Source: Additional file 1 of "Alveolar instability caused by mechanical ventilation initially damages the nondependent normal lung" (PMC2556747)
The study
The authors ventilate anaesthetised, paralysed, open-chest adult male Sprague-Dawley rats and film alveoli just under the pleura with an in vivo microscope. They test how high-pressure ventilation, lung position (dependent or nondependent) and positive end-expiratory pressure (PEEP) affect alveolar mechanics, meaning the change in alveolar size and shape with each breath.

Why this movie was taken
It is the normal reference, with the baseline ventilator settings (control pressure 14 cmH2O above PEEP, PEEP 3 cmH2O), not the injurious ones. Single panel, colour video under reflected white light (epi-illumination), with no dye or fluorescent marker; colours are those of the tissue. A coverslip is held on the pleura by gentle suction (5 cmH2O or less). The rounded outlined units are individual alveoli. Final magnification 130x; the paper gives a field area of 1.22 × 10^6 µm². Lung position and frame timing are not stated for this movie; no clock or scale bar is visible.

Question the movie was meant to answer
How do subpleural alveoli of the normal lung behave, in size and shape, over the breathing cycle?

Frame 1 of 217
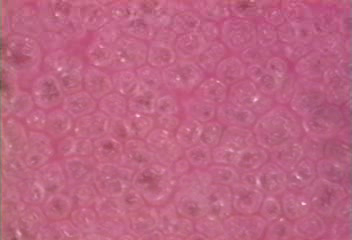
These are the outermost alveoli of a living rat lung, air sacs seen through the thin pleura, packed so closely that neighbours share walls. Each septum normally carries a capillary mesh between thin type I epithelial cells, and type II cells secrete surfactant, which lowers surface tension and keeps small airspaces from collapsing. Elastin and collagen link the septa, so each alveolus is also held open by its neighbours. With the chest open and the muscles paralysed, the ventilator does the breathing: pressure drives air in, elastic and surface recoil push it out, and PEEP keeps some pressure in the lung at end-expiration. The test is whether healthy alveoli swell, change shape, or open and close with each breath.

At this moment the alveoli are open and aerated across nearly the whole field: rounded to polygonal outlines abut one another, and glints mark the reflective air–tissue surfaces. Their sizes vary, as expected where the pleura meets sacs at different depths. Blood in the septa probably gives the tissue its colour, and the denser patches where several alveoli meet are probably thicker tissue or small vessels, though a few collapsed alveoli cannot be excluded. One frame cannot reveal the breath phase, and the suctioned coverslip may itself restrain or support these alveoli.

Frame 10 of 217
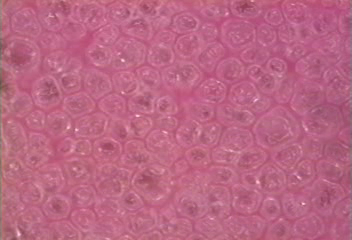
The lung is probably being inflated already, yet the alveoli hold their size and neighbours: the same large and small sacs sit against the same partners, and none visibly opens or collapses. Their tissue turns slightly paler through these frames, while the pattern of glints inside the rims changes faster than the rims move. In a companion movie of injured lung from this study, the paler phase of each cycle is the one in which collapsed alveoli pop open, so paling here suggests inspiration. Probably the rising pressure squeezes blood from septal capillaries, though the camera's colour balance could contribute.

The walls also become much crisper. Much of that is probably the recording starting up, since the companion movie opens with the same softness in a different part of the breath, so it should not be read as inflation. The sharper view strengthens the reading that nearly all these airspaces are open, each pressed into a polygon where neighbours meet. The denser tissue between some alveoli stays put, so nothing there is recruited.

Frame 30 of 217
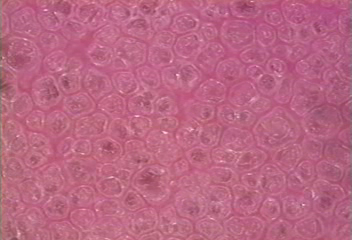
The lung probably breathes out here, while the alveoli stay open at almost the same size with the same neighbours. Between about frames 15 and 20 glints fade in some alveoli and appear in others, smooth interiors turn mottled, and the largest sac's inner ring loses its fullness inside an almost unmoved polygonal wall. The change is quick at first and then tails off, as passive elastic recoil would when the ventilator releases its pressure.

The tissue, palest around frame 17, then begins to regain colour, which would fit blood returning to septal capillaries as the pressure on them falls. A glint depends on the angle of a curved air–tissue surface, so septa slackening slightly in depth could shift it without a measurable change in area; a small focal shift could do the same. No airspace appears or disappears and the dense tissue between alveoli is not replaced by air, so this probable expiration brings neither collapse nor recruitment.

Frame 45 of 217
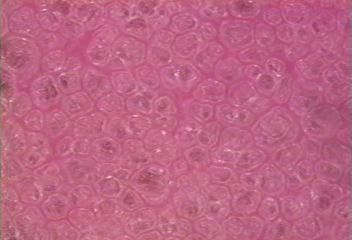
The septa probably refill with blood as the lung rests in expiration: the tissue deepens in colour steadily, its ratio of long- to mid-wavelength light rising about 4%, while the alveoli keep their size, polygonal shape and neighbours. Lower airway pressure lets alveolar capillaries widen, so slow refilling after a breath would look like this, although a drift in the camera's colour balance cannot be excluded.

The surface pattern inside the rims hardly changes now, so the quick movement of the breath is over. The field slides sideways by a small fraction of an alveolar width, neighbours moving together, which means the lung or the stage is shifting under the coverslip rather than septa stretching. In the last frame, during one such slide, the walls soften. No airspace vanishes, so the softening is motion or loss of detail in the recording rather than derecruitment. Surfactant, shared septa and PEEP are enough to explain alveoli that stay open here.

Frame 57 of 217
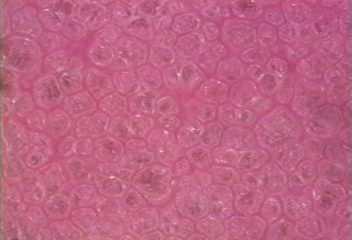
The lung rests in what is probably late expiration, and the alveoli stay open at constant size, with no visible inflation, recruitment or collapse. The largest sac and its packed neighbours keep their polygonal outlines and shared walls, and the tissue colour, which had been deepening, now nearly levels off, as it would once the septal capillaries have refilled.

The whole sheet slides sideways by roughly 10 µm, a small fraction of an alveolar width, mostly in one move before frame 52, and stays displaced. Because neighbours move together and their spacing does not change, septa are not stretching. A single slide that is not reversed suits neither heartbeat nor airway pressure well, so a shift of the lung or stage under the coverslip is more likely. The walls grow a little softer by the end with the same outlines, and no airspace goes missing, so a small change of focus is more likely than derecruitment.

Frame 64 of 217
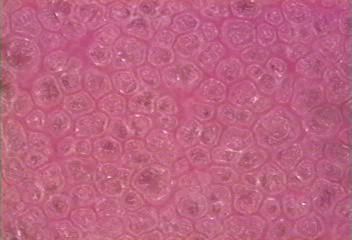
The ventilator probably starts the next inspiration here, and the alveoli meet it with hardly any change in size. For most of the interval the surface pattern is steady; from about frame 62 the walls sharpen across much of the field and glints move to new places inside the same rims. The largest sac and its neighbours keep their polygonal outlines, and the dense tissue at the junctions is not replaced by air, so nothing is visibly recruited or lost.

The interior pattern is moving back toward the one seen before the change near frame 17, so the surface is repeating a state rather than drifting. In the study's companion movie of injured lung, the same sudden crispening accompanies collapsed alveoli popping open, which supports inflation, though this movie carries no pressure trace. The side whose walls had softened shows the same alveoli with clear rims, which further weakens derecruitment as an explanation. The alveoli are taking up little of the breath as a change in outline; expansion in depth or in the ducts remains unseen.

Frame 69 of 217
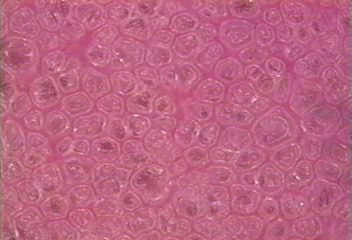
The lung probably continues to inflate, while its alveoli stay open at nearly the same size. Their rims sharpen over these few frames, most clearly among the small sacs on the side opposite the largest alveolus, and each keeps its corners and neighbours. The change is fast at first and already slowing, as expected of a lung filled by a fixed pressure, where flow falls as the pressures equalise.

The sheet also slides sideways by about 6 µm, a small fraction of an alveolar width. Sacs far apart move together without their spacing widening, so the inflating lung is probably sliding a little under the coverslip while its septa do not stretch in this plane. The clearer view separates adjoining airspaces by a continuous band of tissue, presumably septa with their capillary blood, and the tissue is only just beginning to pale. The denser junctions persist without filling with air, so there is no sign of recruitment. Refocusing could mimic the sharpening alone, but not so easily the slide and paling with it.

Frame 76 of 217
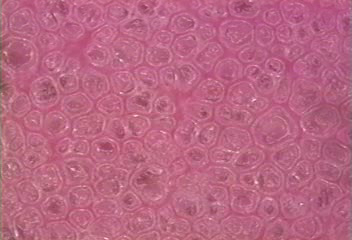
The lung probably nears the top of the inspiration, and its septa lose colour while the alveoli keep their outlines. The tissue pales by about 4% in its colour ratio over these few frames, as capillaries squeezed by rising alveolar pressure would if they gave up blood; the camera's colour balance may add to it. In ventilated rabbits with injured lungs, fewer alveolar capillaries are perfused in inspiration than in expiration (PMC11618265), so the direction fits.

The visible movement is inside the rims and is levelling off. Several alveoli lose part of their mottled glints and look smoother, and the inner contour of the largest sac becomes a fuller, rounder ring inside the same polygonal wall. That ring is probably a curved or deeper part of the wall catching light, not the alveolar boundary, since neighbouring walls keep their spacing. Septa rounding or bulging in depth could produce it, as could a focal shift through curved walls. The dense junctions persist, so recruitment is not evident.

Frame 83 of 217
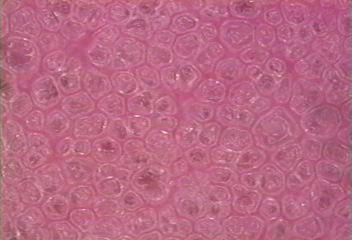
The lung probably begins to empty again, and the alveoli stay open at nearly constant size. Until about frame 79 the smooth interiors hold and the tissue goes on paling; then within a few frames glints break up, mottling returns inside several sacs, and the sheet slides back by roughly 4 µm. The spacing between distant alveoli does not change, so the septal network is not visibly recoiling in this plane.

The largest sac's inner ring loses its full, round form and becomes more angular inside a nearly unchanged polygonal outer wall. In another large sac, a bright fold over the dark centre dims, though the outline persists, so this is not closure. The same quick loss of smooth interiors came near frame 17, about 64 frames earlier, at the same palest moment of the tissue. Such a return suits expiration: recoil carries septa back as pressure is released, although the pleura moving through focus could contribute. The dense junctions persist, and no airspace is recruited or collapses.

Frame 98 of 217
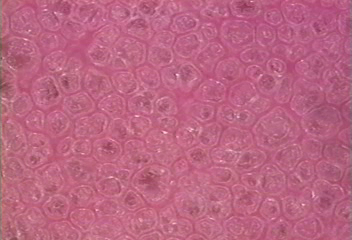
The lung probably finishes emptying, and its alveoli hold their size and neighbours. The quick part of the return is over within a frame or two; what follows is a slow tail in which interiors keep changing slightly, as recoil fades and the septa and their surfactant films settle. The tissue, palest at the start, regains about 3% in its colour ratio, which would fit capillaries refilling as alveolar pressure falls.

The largest sac keeps its polygonal outer wall while the ring inside it breaks into mottling. Beside it, a neighbour loses its crisp double rim, and the septum between two adjoining small sacs stays bright, yet all remain outlined as separate airspaces. Farther away most rims stay clear. Such patchiness suits slight bulging or tilting of individual septa, although focal change across an uneven pleura could do the same.

The sheet moves together with no lasting increase in spacing. The dense junctions persist, so this expiration brings neither recruitment nor collapse.

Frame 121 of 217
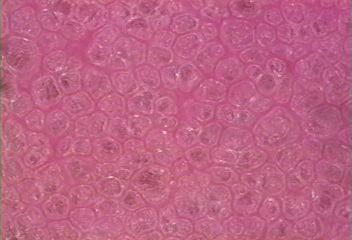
The lung rests in what is probably the long expiratory pause, and its alveoli stay open at constant size with the same neighbours and shared walls. The tissue between and over the alveoli keeps deepening in colour, by about 4% in its colour ratio, as it did after the expiration near frame 17. A tint change that recurs in the same part of the breath is more likely to follow the ventilator than to be a random drift; septal capillaries refilling under low airway pressure would explain it. It is no stronger in the septa than over the sacs, however, and the camera's colour balance could contribute.

Inside the rims the change is slow. In two of the larger sacs with dark centres, the smooth dark patch gradually gives way to fine streaks while the outer wall holds. The dark area is probably the deeper airspace or its floor, and the streaks light caught on deeper septa as they settle or tilt slightly. Neither sac is closing. The sheet shifts only slightly as a unit, and no airspace is recruited or lost at PEEP.

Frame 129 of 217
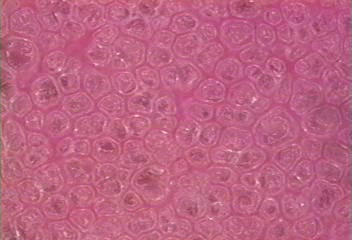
The ventilator probably delivers another breath, while the alveoli stay open and almost unchanged in size. After a few steady frames, from about frame 125 the rims sharpen quickly and glints jump to new places inside fixed outlines. The largest sac regains a rounder inner ring, and the streaks in the two dark-centred sacs give way to smoother dark floors, quickly reversing a change that had built up slowly. Outer walls and the spacing between distant alveoli hold.

This onset comes about 64 frames after the one near frame 62, and the two returns near 17 and 80 are also about 64 frames apart. Such regularity favours the ventilator over chance refocusing. In the study's companion movies the same brief, crisp phase recurs each breath, and in the injured lung it is when collapsed alveoli pop open, so this is probably inspiration. The tissue is still at its deepest colour here; in the last breath paling also lagged behind the onset. No collapsed alveolus opens, because none was visibly closed, and any volume change may lie in depth or in the ducts.

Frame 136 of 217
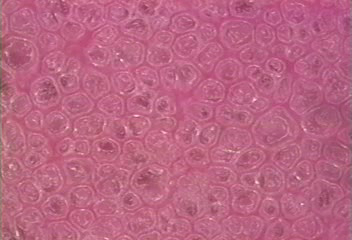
The lung probably fills toward the top of the breath, while its alveoli stay open with unchanged neighbours and nearly unchanged outlines. Over these few frames several sacs gradually lose their mottled glints and show smoother floors inside clearer rims, and the largest sac's inner ring becomes fuller within the same polygonal wall. The tissue pales at the same time, again a little after the onset, as it did between frames 69 and 76. Rising pressure squeezing septal capillaries would produce that order, though the camera's colour balance may contribute.

Fast onset, slowing approach and delayed paling now repeat from the last breath, which strengthens the case for the ventilator. Septa rounding in depth would explain the smoother floors, but so would a cyclic focal shift.

The response is not uniform: next to the sac with the bright internal fold, one alveolus turns hazier as others clear, probably because the pleura is uneven or tilting there. Its place is not taken by dense tissue, so this is not collapse. The dense junctions persist, leaving no visible recruitment.

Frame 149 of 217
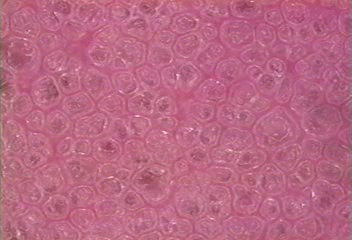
The lung probably holds its inflation briefly and then begins to empty, while the alveoli stay open and their outlines barely change. Until about frame 143 the smooth interiors persist and the tissue goes on paling. Over the last few frames glints break up and mottling returns inside many rims, the largest sac's inner ring loses its smooth form within the same polygonal wall, and the sheet slides back by about 4 µm. The bright fold in the dark-centred sac dims.

The same return came near frames 17 and 80, so it now recurs at about 64-frame intervals, each time at the palest point of the tissue. Recoil as pressure is released would produce it, though the frames cannot separate septal bending from focal shift. The inflated phase lasts roughly 20 of the 64 frames, so this lung spends most of each breath in expiration.

Beside the fold-bearing sac, a very small alveolus stands out more clearly in the tissue. Its faint outline was visible earlier in this interval, so this is more likely clearer viewing than recruitment.

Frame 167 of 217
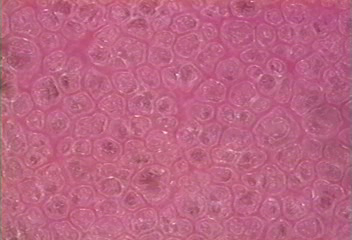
The lung probably rests again after breathing out, with its alveoli open, their neighbours the same and their outlines nearly unchanged. The sheet is almost motionless now, moving less than a micrometre. A heartbeat would not pause, so the larger shifts seen earlier were probably not cardiac.

The slow changes of early expiration recur: interiors keep settling through most of the interval, and the smooth dark floors of several sacs gradually give way to lighter streaks while the outer walls hold, as they did between frames 98 and 121. The tissue regains about 4% in its colour ratio from its palest, which would suit septal capillaries refilling under low airway pressure. Septa slackening in depth could expose the streaks, as could the pleura moving through focus. Rims look briefly softer in the last frames, but with the same outlines and probably only as loss of detail in the recording, so this is not collapse. The largest sac and the dense junctions beside the small alveoli persist, and no airspace is recruited or lost.

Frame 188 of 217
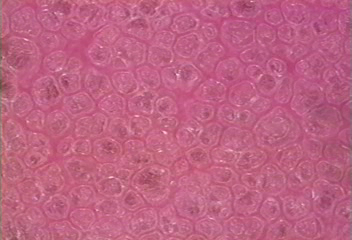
The alveoli rest in what is probably the end-expiratory part of the cycle, held at PEEP: all stay open, with the same neighbours and unchanged outlines. The sheet is essentially still, so neither heartbeat nor pressure is moving this surface noticeably. The streaks that had begun to replace the smooth dark floors persist and become finer, most clearly in the large sac at the margin and in the dark-centred one among the small alveoli, while their outer walls hold. The largest sac keeps its mottled interior inside the same polygonal wall.

The tissue goes on deepening in colour, by about 3% in its ratio, to its fullest so far. The same slow deepening filled frames 98 to 121, about 67 frames earlier, so this still phase recurs. Septal capillaries refilling would fit, as would a camera following the scene. In the study's injured lung, this long phase is when alveoli lie collapsed; here they stay open through it without visible derecruitment, as surfactant, septal tethering and PEEP would allow.

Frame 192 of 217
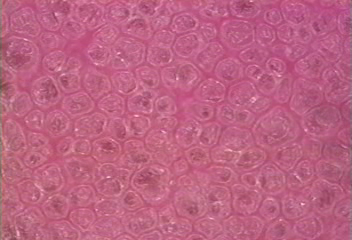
The ventilator probably starts its next inspiration, while the alveoli stay open and their outlines barely change. After two still frames, from about frame 190 to 192 the rims sharpen across much of the field, glints move or dim inside fixed walls, and the sheet begins to slide sideways in the same direction as in the earlier breaths. The streaks in the large sac at the margin give way to a smoother, darker floor within a clearer rim, quickly reversing a change that built up slowly.

This is the third such onset seen, about 64 frames after the one near 126 and 128 after the one near 62. Regular timing and a repeated slide make manual refocusing unlikely, although breathing could still act by carrying the pleura through focus rather than by bending septa. The abrupt start after a long still phase suits inflation from end-expiration. The tissue is still near its deepest colour, so any squeezing of septal blood has barely begun. The largest sac's polygon and the dense junctions persist, so no recruitment accompanies the movement.

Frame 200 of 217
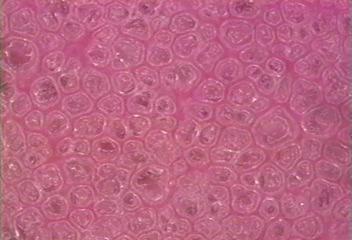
The lung probably goes on filling along the same course as in the earlier breaths, while its alveoli stay open with the same neighbours. Most of the change comes in the first half of the interval and then levels off: rims become more continuous, and the largest sac's mottled interior clears to a fuller inner ring within the same polygonal wall. The sac at the margin and the dark-centred one among the small alveoli regain smooth, well-bounded floors. The sheet slides by about 2 µm and stops. Spacing between distant sacs does not measurably change, so septal stretch in this plane is too small to see.

The tissue pales by about 3% in its colour ratio as filling proceeds, once more behind the onset, in keeping with blood being squeezed from septal capillaries. The unevenness recurs too: beside the fold-bearing sac, small outlines blur while most others clear, as around frame 136. That suggests a fixed local difference in pleural depth or tilt, with no dense tissue replacing the air. The dense junctions persist, so this inflation passes without visible recruitment.

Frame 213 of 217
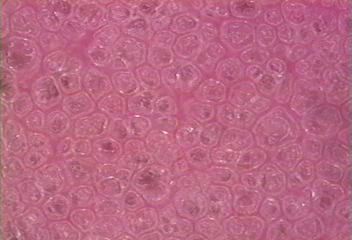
The lung probably holds its inflation and then breathes out, while the alveoli stay open with the same neighbours and nearly unchanged outlines. Until about frame 208 the sacs are almost motionless, and the tissue pales to its lightest. Then, within a few frames, mottling returns inside many rims, the largest sac's inner ring loses its full form within the same polygonal wall, the bright fold in the dark-centred sac dims, and the sheet slides back by about 4 µm. Such returns came near frames 17, 81 and 146, so they recur about every 64 frames, after inflated phases of similar length. Recoil letting septa relax in depth as pressure falls would fit, but focal shift may contribute.

The very small alveolus beside the fold-bearing sac stands out again at this same phase. Its faint outline was already present during the plateau, which supports clearer viewing over cyclic recruitment. Three inflations seen from onset to release have now passed with subtle changes inside the rims, and no visible collapse, reopening or measurable widening.

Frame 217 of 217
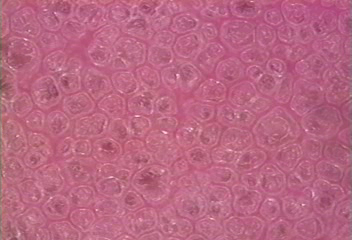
The alveoli settle after the probable expiration and stay open, with the same neighbours and the same outlines. The largest sac's inner ring stays broken within its polygonal wall, the sheet is nearly still, and the tissue has just begun to regain colour. Change slowed in the same way after the earlier returns, so this is probably the start of another expiratory pause, though the movie ends too soon to show it.

Across the recording, three full breathing cycles and the end of one more inflation, no alveolus visibly collapses or reopens. The typical local change in area between the inflated and resting phases is about 0.2%, where an added 5% would have shown. Airspaces held open by PEEP, surfactant and shared septa would behave this way. The lung's volume change probably goes into alveolar depth, the ducts or deeper alveoli, none of which this view measures. The coverslip also matters: in an earlier comparison from this group, normal alveoli changed by 1.1% with suction and 8.3% without it (PMC2206429), so the window itself may hide some normal expansion.

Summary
Subpleural alveoli share thin, capillary-bearing septa, so each is held open by its neighbours; surfactant lowers surface tension, and PEEP keeps pressure in the lung at end-expiration. In this movie nearly all visible airspaces stay open from frame 1 to 217, with the same neighbours and nearly constant polygonal outlines.

What changes follows a cycle of about 64 frames, probably the ventilator's. Rims sharpen and interiors turn smooth from about frames 62, 126 and 190; mottling returns quickly at 15–20, 80–84, 144–149 and 209–213. The movie therefore opens during one inflation (the blur of its first frames is probably the recording starting) and then covers three full cycles. The smooth phase lasts about 20 frames and is probably inspiration: in the study's injured lung, collapsed alveoli pop open in the matching phase. During it the sheet slides a few micrometres and the tissue pales by about 7% in its colour ratio, lagging the onset; colour then returns slowly through expiration, while smooth dark floors turn streaky. Squeezing and refilling of septal capillaries would explain the colour. Other shifts of the sheet, before about frame 128, stop later and are probably not heartbeat.

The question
The movie answers this largely, for the imaged plane. At baseline settings the alveoli are stable: between the inflated and resting phases the typical local area change is about 0.2%, where an added 5% would have been detected, and no airspace opens or closes. Single alveoli are less certain, because their rims change appearance and individual estimates scatter by several percent.

Inspiration and expiration are assigned by comparison, without a pressure trace. Depth, ducts and deeper alveoli are unseen. The coverslip matters: in earlier work from this group, normal alveoli changed by 1.1% with suction and 8.3% without (PMC2206429). Where the lung's volume change goes remains open.

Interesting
1. The tissue pales with each inflation and regains colour over some 40 frames. Alveolar capillaries are less perfused in inspiration in ventilated, injured rabbit lungs (PMC11618265), so septal blood is a plausible cause. The cycle is certain, its cause is not: the tint changes equally over septa and sacs, and an automatic camera colour balance could contribute. A fluorescent plasma tracer, or fixed camera gains with recorded airway pressure, would test it.

2. Smooth dark floors become streaky slowly in expiration (98–121, 150–188), then clear quickly at the next inflation. Viscoelastic septa or surfactant films settling after pressure falls may do this. Confidence is low, because a focal change fits too. Depth-resolved imaging such as optical coherence tomography during a breath-hold would test it.

3. Beside the fold-bearing sac, small outlines blur while most others clear (near 136 and 200). Local septal mechanics or pleural depth may differ there. I am fairly confident that the pattern repeats, but not of its cause. Mapping surface height through the breath, with and without suction, would separate these.

